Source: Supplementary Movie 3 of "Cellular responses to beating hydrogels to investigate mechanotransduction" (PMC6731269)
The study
The authors make thin, soft, temperature-sensitive hydrogel films (60/40 NIPAM/NEAM, transition near 37 °C) bonded to glass. Gold nanorods in the gel turn near-infrared light into heat. L929 mouse fibroblasts are grown on such films in other experiments.

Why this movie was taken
It is part of the characterisation of the gel under different laser settings. An 808 nm laser is pulsed at 340 mW with 20 ms ON time, a shorter pulse than the 100 ms of the companion Movie 2; the rate is probably 1 Hz, as in the matching figure. Single brightfield panel, no fluorescent marker. The gel surface was moulded with parallel ridges and valleys, each 25 µm wide in the mould; the paper does not label which stripes in this view are ridges. It does not mention cells in this movie. Printed clock 0 to 4000 ms, marked real time; 401 frames, about 10 ms apart. Scale bar 50 µm.

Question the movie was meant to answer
Does the patterned gel change shape during short laser pulses, and if so by how much and with what timing?

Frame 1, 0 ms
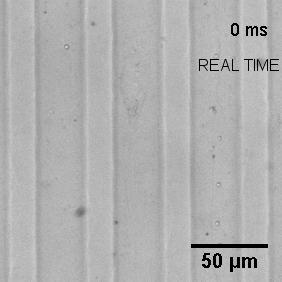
The system here is mainly a synthetic muscle-like substrate, a gel of the kind built to tug on fibroblasts. Its NIPAM/NEAM chains form a crosslinked network that holds water through hydrogen bonds when cool. Near 37 °C such chains dehydrate, collapse against one another and expel water, and on cooling they take it up again. Embedded gold nanorods absorb the 808 nm light and release it as heat, so each 20 ms pulse tests whether brief heating can drive enough water out to deform the gel, and how quickly it recovers. That deformation would strain a cell's adhesions, and through them integrins and the actin cytoskeleton. One wide stripe carries a faint, tapered, granular patch, about 20 by 50 µm. It resembles the flattest fibroblasts in the study's Movie 2, so it may be a thin spread cell or its remains.

The gel appears swollen, with straight, continuous walls outlined by refraction. The pattern repeats about every 50 µm, as moulded, which fits a base pinned to glass. Yet the stripes are unequal, roughly 32 and 18 µm instead of 25 each. Probably the wider ones are ridges whose free sides have swollen into the valleys; if so, collapse should narrow them. A single frame cannot show whether the network is at rest or still recovering from earlier heating.

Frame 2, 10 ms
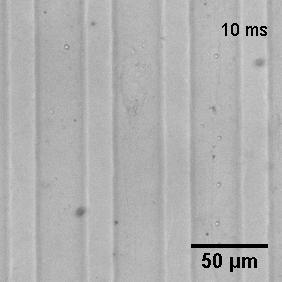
The gel does not measurably deform in these first 10 ms: averaged along the walls, the wide stripes stay at about 32.35 µm and the narrow ones near 18 µm, to within about 0.03 µm. The network is therefore still largely hydrated, with no sudden loss of water under way. The dark speck and small ring that seem to appear were under the removed caption, so they are not bubbles or expelled material.

Either no pulse has just fired, or one has begun and too little water has left for the walls to move. Heat should cross a ridge this size within a few milliseconds, whereas water has to seep through the polymer mesh, which is usually slower. A short lag between heating and shrinkage would therefore be plausible. Slow re-swelling after an earlier pulse could not be recognised over so short a time, so this is a starting width rather than a proven resting state.

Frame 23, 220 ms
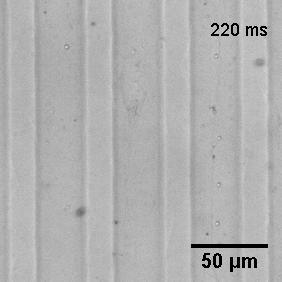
The gel is taking up water slowly rather than resting. The wide stripes broaden from about 32.35 to 32.42 µm and the narrow ones shrink by a similar amount, too little to see by eye but consistent when averaged along the walls. This is the direction expected if the wide stripes are ridges whose sides swell into the valleys.

No contraction begins: neither the wall positions nor the sharpness of the wall outlines jumps in these 210 ms. A pulse at the start with a delayed response is therefore unlikely. More probably the network was heated before the clock started and its chains are still rehydrating. The uptake is far slower than heat would cross one ridge, so it is probably paced by water and chains moving through the mesh, or by gradual cooling of the wider heated area. The two cannot be separated here.

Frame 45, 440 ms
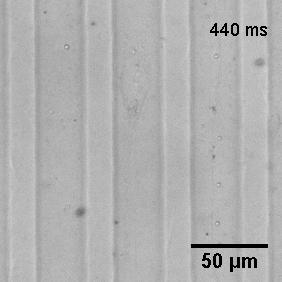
The gel keeps re-swelling, but more slowly: the wide stripes gain only about 0.02 µm between 220 and 440 ms, reaching about 32.44 µm. The wall outlines keep the same sharpness, so no new collapse interrupts the uptake of water.

This slowing is what a network approaching its swollen equilibrium should do, because the osmotic drive to draw in water falls as the chains rehydrate. It supports an earlier pulse, delivered before the clock started, over a gel that has never been heated. The walls drift outward together on both sides of each wide stripe, which argues against the whole view shifting. If the rate is 1 Hz, the next pulse should fall before about 1000 ms.

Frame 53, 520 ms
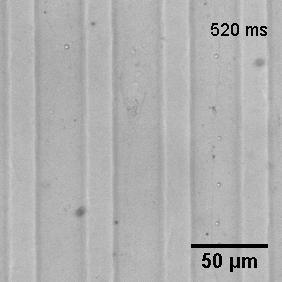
The gel reaches the end of its re-swelling: the wide stripes are at about 32.48 µm by 520 ms, only about 0.03 µm wider than at 440 ms. The walls keep their sharpness and the beads and specks keep their spacing, so no contraction has started.

The network is now probably close to fully hydrated for the temperature of its surroundings. A 20 ms pulse strong enough to collapse the chains should sharpen or move the walls within tens of milliseconds, and no such excursion occurs in this 80 ms window. One small bead looks slightly crisper, but its neighbours do not change with it, so this is probably flicker rather than the surface rising or sinking through focus. The gel is probably waiting for its next pulse, though the laser itself cannot be seen.

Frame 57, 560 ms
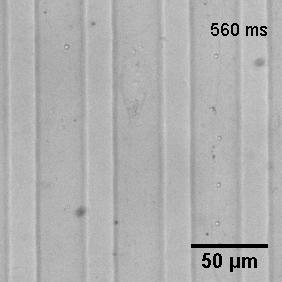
The gel begins to contract: a response starts near 550 ms, presumably because a laser pulse has just heated the nanorods and taken the network toward its transition. The dark borders of every wide stripe deepen together within 10–20 ms, and by 560 ms the wide stripes have begun to narrow, from about 32.48 to 32.35 µm. The narrow stripes widen to match.

The wall outlines change before most of the sideways movement. That order is plausible if the outermost polymer at the free walls loses water first, making the walls denser or steeper, while the rest follows as water drains through the mesh. Warming also alters refraction directly, so part of the early change may be optical. Beads in the middle of stripes change little in focus, which argues against the whole surface simply moving through focus. The narrowing fits the idea that the wide stripes are ridges.

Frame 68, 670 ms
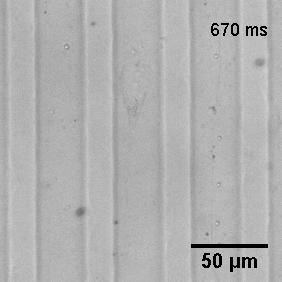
The gel completes a small contraction and starts to recover. The wide stripes shrink from about 32.35 µm at 560 ms to about 32.16 µm between 600 and 650 ms, roughly 0.3 µm or 0.9% below their width before the pulse. By 670 ms they are back near 32.2 µm. Both walls move inward by about 0.15 µm each, as expected for a ridge shrinking about its middle over a pinned base.

The wall outlines are sharpest near 570 ms and are already softening while the ridges go on narrowing. Narrowing therefore outlasts a 20 ms pulse that began near 550 ms: heat remains in the film and water is probably still draining. The beads and the granular patch near stripe centres show no clear sideways motion, which fits a strain that displaces the walls most and the centre least. A cell spanning a ridge would feel a small, brief inward pull.

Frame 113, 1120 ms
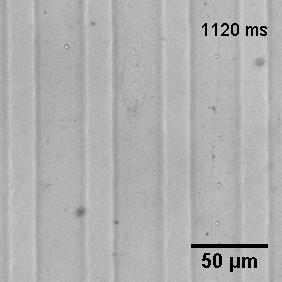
The gel swells back. The wide stripes broaden from about 32.2 µm at 670 ms to about 32.39 µm at 1120 ms, fast at first and then ever more slowly, while the last of the wall sharpening fades during the first few hundred milliseconds. No new contraction begins.

Contraction took under 100 ms but recovery takes most of a second. Such asymmetry is known in thin PNIPAM-type films, where re-swelling slows strongly when the surroundings are close to the transition temperature [PMC9059119]. Here the film is tuned to sit near 37 °C, so chains probably rehydrate under only a weak osmotic drive. Gradual cooling of the heated area could also set the pace: in the study's thermal movie the warmed spot takes hundreds of milliseconds to fade, although its laser settings may differ. If pulses come at 1 Hz, the next should arrive near 1550 ms.

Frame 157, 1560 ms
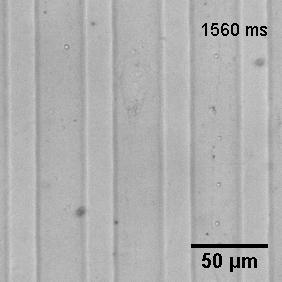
The gel finishes re-swelling and then contracts again at the very end of this interval. The wide stripes rise from about 32.39 to 32.46 µm by 1500 ms. Near 1550 ms the dark borders of all walls deepen within 10–20 ms, and by 1560 ms the stripes have narrowed to about 32.34 µm.

This comes about 1000 ms after the first response, which matches the expected 1 Hz pulses and makes a laser trigger far more likely than drift or vibration. The order also repeats: the wall outlines change first and the sideways movement follows. Because the width had returned to within about 0.02 µm of its earlier value before this pulse, one second is long enough for the network to rehydrate almost completely, so no strain is carried into the second cycle.

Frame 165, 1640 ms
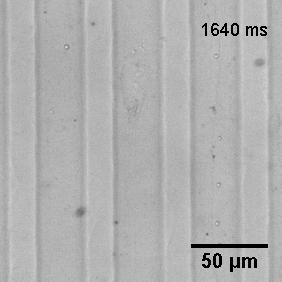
The gel contracts for the second time. The wide stripes shrink from about 32.34 µm at 1560 ms to about 32.15 µm near 1600 ms, then stay near 32.2 µm to 1640 ms. The total narrowing of nearly 0.3 µm equals that of the first cycle within measurement noise.

The dark borders, strongest at 1560 ms, are already fading by half at 1640 ms while the ridges are still narrow. The walls' refractive state and their position therefore relax on different clocks. Probably the outermost polymer cools or takes water back first, while water returns more slowly to the bulk of the ridge. The narrowing continues for some 30–40 ms after a 20 ms pulse that began near 1550 ms should have ended, so its timing probably reflects residual heat and drainage through the mesh more than the light itself.

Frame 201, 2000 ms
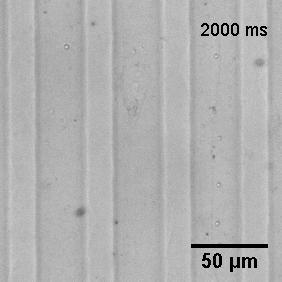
The gel swells back for the second time. The wide stripes broaden from about 32.2 µm at 1640 ms to about 32.36 µm by 2000 ms, while the dark borders fade to nearly their resting strength. Recovery is again gradual and uninterrupted, with no new contraction.

The time course matches the previous cycle, with roughly two thirds of the lost width regained within about 450 ms of the pulse. That repeatability suggests a reversible change in hydration, since damage or detachment from the glass would leave the walls in a different place or alter the course from cycle to cycle. An adhering cell would therefore feel a quick inward pull followed by a much slower release, a load that is not symmetrical in time.

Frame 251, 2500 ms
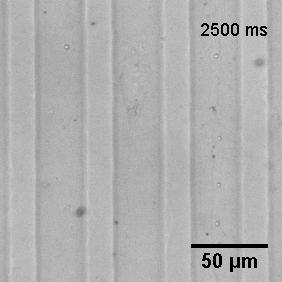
The gel completes its second recovery. The wide stripes broaden only from about 32.37 to 32.46 µm between 2000 and 2500 ms, the same width as before each of the two earlier pulses. In the last frame the dark borders may be starting to deepen, though the stripes have not yet narrowed.

The slowing rise shows the network approaching its hydrated equilibrium again, and the return to the same width rules out ratcheting over two cycles. If pulses come at 1 Hz, the laser is on for only 2% of the time, averaging about 7 mW. Heat evidently does not accumulate enough between pulses to shift the resting width. The next contraction is now due.

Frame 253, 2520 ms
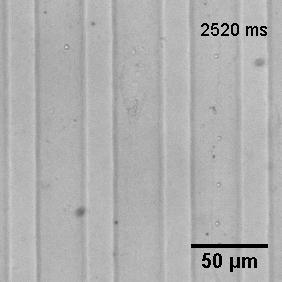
The gel starts its third contraction. The dark borders of all walls deepen sharply between 2500 and 2520 ms, and the wide stripes narrow from about 32.45 to 32.33 µm, so water is beginning to leave the network. The joint crispness of the walls is therefore part of a real response, and specks lying on the walls sharpen with them.

The clock puts this onset about 960 ms after the second, close to the expected 1 Hz. As before, the outlines change by 10 ms, when the stripes have hardly narrowed at all. Early densification or steepening at the free walls could cause that, and so could a temperature-driven change in refraction. Beads in the middle of stripes do not sharpen consistently, so a rise or fall of the whole surface is not needed to explain it.

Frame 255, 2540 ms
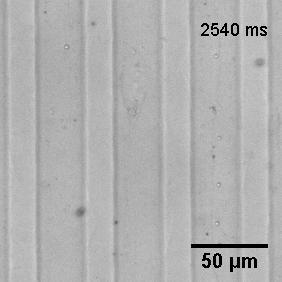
The gel continues its third contraction from 2520 to 2540 ms. The wide stripes narrow from about 32.33 to 32.21 µm, so most of the eventual shrinkage has occurred within about 40 ms of onset. The dark borders have just passed their strongest and begin to soften.

A 20 ms pulse that began near 2505 ms would end during this interval, yet the ridges keep narrowing through it. That fits residual heat holding the chains near collapse while water still drains out. The beads show only patchy changes in sharpness, so any change in height is too small or too gentle to defocus them together. The walls and the stripe centres thus behave differently, as expected if free side faces deform more than a surface held by the base below.

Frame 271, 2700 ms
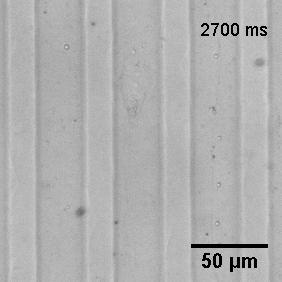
The gel reaches its narrowest and turns to recovery. The wide stripes shrink a little further, from about 32.21 µm at 2540 ms to about 32.15 µm between 2560 and 2620 ms, then broaden to about 32.26 µm by 2700 ms. The total loss is again about 0.3 µm, or 0.9% of the width. The dark borders fade steadily throughout, to about a quarter of their peak change.

This is the third contraction of nearly identical size, so the response neither fatigues nor grows over these cycles. The network lingers near its narrowest for about 60 ms before swelling visibly. During that time outflow and uptake of water probably nearly balance, as the film cools back through its transition. A fibroblast would feel its strongest pull here, well after the light has gone off.

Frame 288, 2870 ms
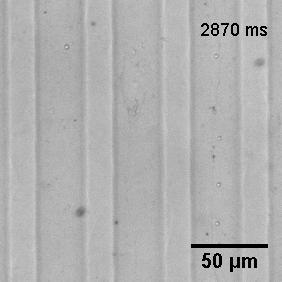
The gel is rehydrating after its third contraction. The wide stripes broaden from about 32.26 to 32.31 µm between 2700 and 2870 ms, and the dark borders return almost to their resting strength. No new contraction begins.

About half of the lost width is regained within about 360 ms of the pulse, while the wall outlines have recovered further. The sideways shape therefore lags behind the change in refraction, consistent with slow water uptake by the body of the ridge. One bead near the clock looks crisper by 2870 ms, but the neighbouring cluster and walls show no matching focus change, so this is probably noise rather than a change in surface height.

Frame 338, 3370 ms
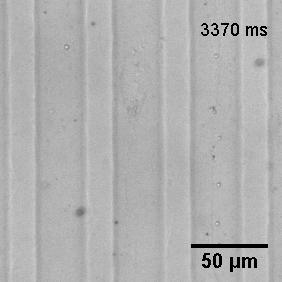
The gel completes its third recovery. The wide stripes broaden from about 32.31 µm at 2870 ms to about 32.46 µm at 3370 ms, with the rise slowing toward the end. The wall outlines stay at their resting sharpness, so no contraction interrupts the uptake of water. The bead below the clock softens again without a matching change in the walls, which supports noise.

The ridges return to the width they had before each earlier pulse. The network therefore shows no ratcheting toward collapse, and each pulse's water loss is reversed before the next is due. At this pulse rate the gel works as a repeatable twitch that nearly resets each time. A rate much faster than 1 Hz would probably catch the ridges before they had re-swollen and so leave them partly contracted.

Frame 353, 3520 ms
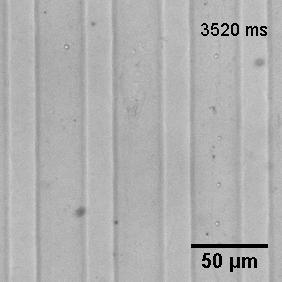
The gel ends its rest and contracts for the fourth time. The wide stripes hold near 32.46–32.48 µm until about 3500 ms. The dark borders then deepen together at 3510 ms, and by 3520 ms the stripes have narrowed to about 32.36 µm.

The onset comes about 1000 ms after the third, again fitting a 1 Hz laser. The same order appears a fourth time: sharper wall outlines first, sideways movement following within 10–20 ms. That fast start agrees with a micrometre-thick PNIPAM-type film heated through gold particles, which collapses with time constants of about 3–10 ms [PMC9059119]. These ridges are larger, so probably only their outer part responds so quickly, with the deeper network following as water drains away.

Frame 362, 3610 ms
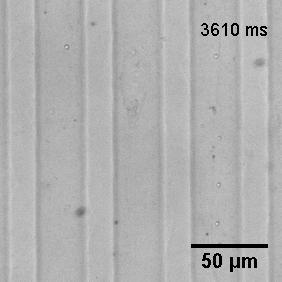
The gel contracts fully for the fourth time. The wide stripes shrink from about 32.36 µm at 3520 ms to about 32.17 µm by 3550 ms and stay there to about 3610 ms, roughly 0.3 µm below their width before the pulse. Meanwhile the dark borders fade to about half their peak change.

Most of the narrowing takes about 40 ms, and the plateau then lasts several times longer than the 20 ms pulse. The network stays collapsed after the light should be off, probably because the warmed film has not yet cooled enough for the chains to rehydrate. The bead, dark cluster and large dark spot keep their places, so the movement belongs to the ridge walls rather than to the whole view. An adhering cell would be held under this slight inward strain for nearly a tenth of a second.

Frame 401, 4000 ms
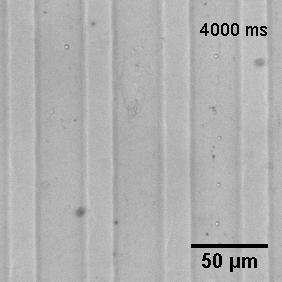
The gel ends the movie partway through its fourth recovery. The wide stripes broaden from about 32.18 µm at 3610 ms to about 32.36 µm at 4000 ms, the same width and rising trend as at the start of the clock. The movie therefore begins and ends in the same phase of the cycle, which suggests that a pulse also fell about half a second before it began.

Four contractions have now occurred, starting near 550, 1550, 2510 and 3510 ms. Each narrowed the wide stripes by 0.28–0.30 µm, about 0.9%, reached its minimum 50–90 ms after onset, and was recovered over most of the following second. The network thus responds to 20 ms of heating, but only slightly, probably because little water drains before it cools. The narrowing supports the wide stripes being ridges. A cell here would feel small, fast inward pulls with slow release and no lasting strain. Any vertical change remains unmeasured.

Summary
The gel is a synthetic actuator for pulling on cells; one faint, tapered granular patch on a wide stripe may be a thin spread fibroblast or its remains. The NIPAM/NEAM network holds water when cool and collapses near 37 °C, while gold nanorods turn 808 nm light into heat. The gel contracts and recovers four times, starting near 550, 1550, 2510 and 3510 ms. Each time the dark borders of all walls deepen within 10–20 ms, then the wide stripes narrow from about 32.5 to 32.2 µm and slowly broaden again. The movie opens and closes during a recovery, so a pulse probably also fell about half a second before the clock started.

The laser is not marked, but repetition at nearly 1 Hz makes it the likely trigger. Probably 20 ms of heating expels only a little water before the film cools. A cell here would feel small, quick inward pulls with slow release and no lasting strain.

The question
Yes, the gel changes shape, but only slightly. The wide stripes narrow by 0.28–0.30 µm, about 0.9% of their width, and the narrow stripes widen to match; each wall moves about 0.15 µm. The change is too small to see by comparing frames by eye, but averaging along the walls shows it at every pulse, while times between pulses show only slow broadening. Most narrowing takes about 40 ms, the minimum comes 50–90 ms after onset, about half is regained by 300–400 ms and nearly all by the next pulse. Widths before the four pulses agree within 0.02 µm, so nothing accumulates. Height cannot be measured here, and some of the early change at the walls may be optical.

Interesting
First, the stripes measure about 32 and 18 µm although moulded at 25 each. The wide ones narrow on heating, as swollen ridges should, and the study's supplement gives ridges of about 32 µm before light. Their sides probably swell into the valleys while the base is pinned. Fairly sure; confocal sections of labelled gel below and above 37 °C would test it.

Second, contraction is several times faster than recovery. In thin PNIPAM-type films, re-swelling slows strongly near the transition temperature [PMC9059119]; slow cooling of the heated area could also contribute. Sure of the asymmetry, less of the cause; repeating the pulses from a cooler start, with synchronised thermometry, would separate them.

Third, the wall outlines change before the ridges narrow and relax sooner, over roughly 130 ms against 440 ms for width. Probably the outer polymer dries and rewets first, but heat alone alters refraction. This is a guess; fast height imaging beside an equally heated, non-responsive gel would test it.

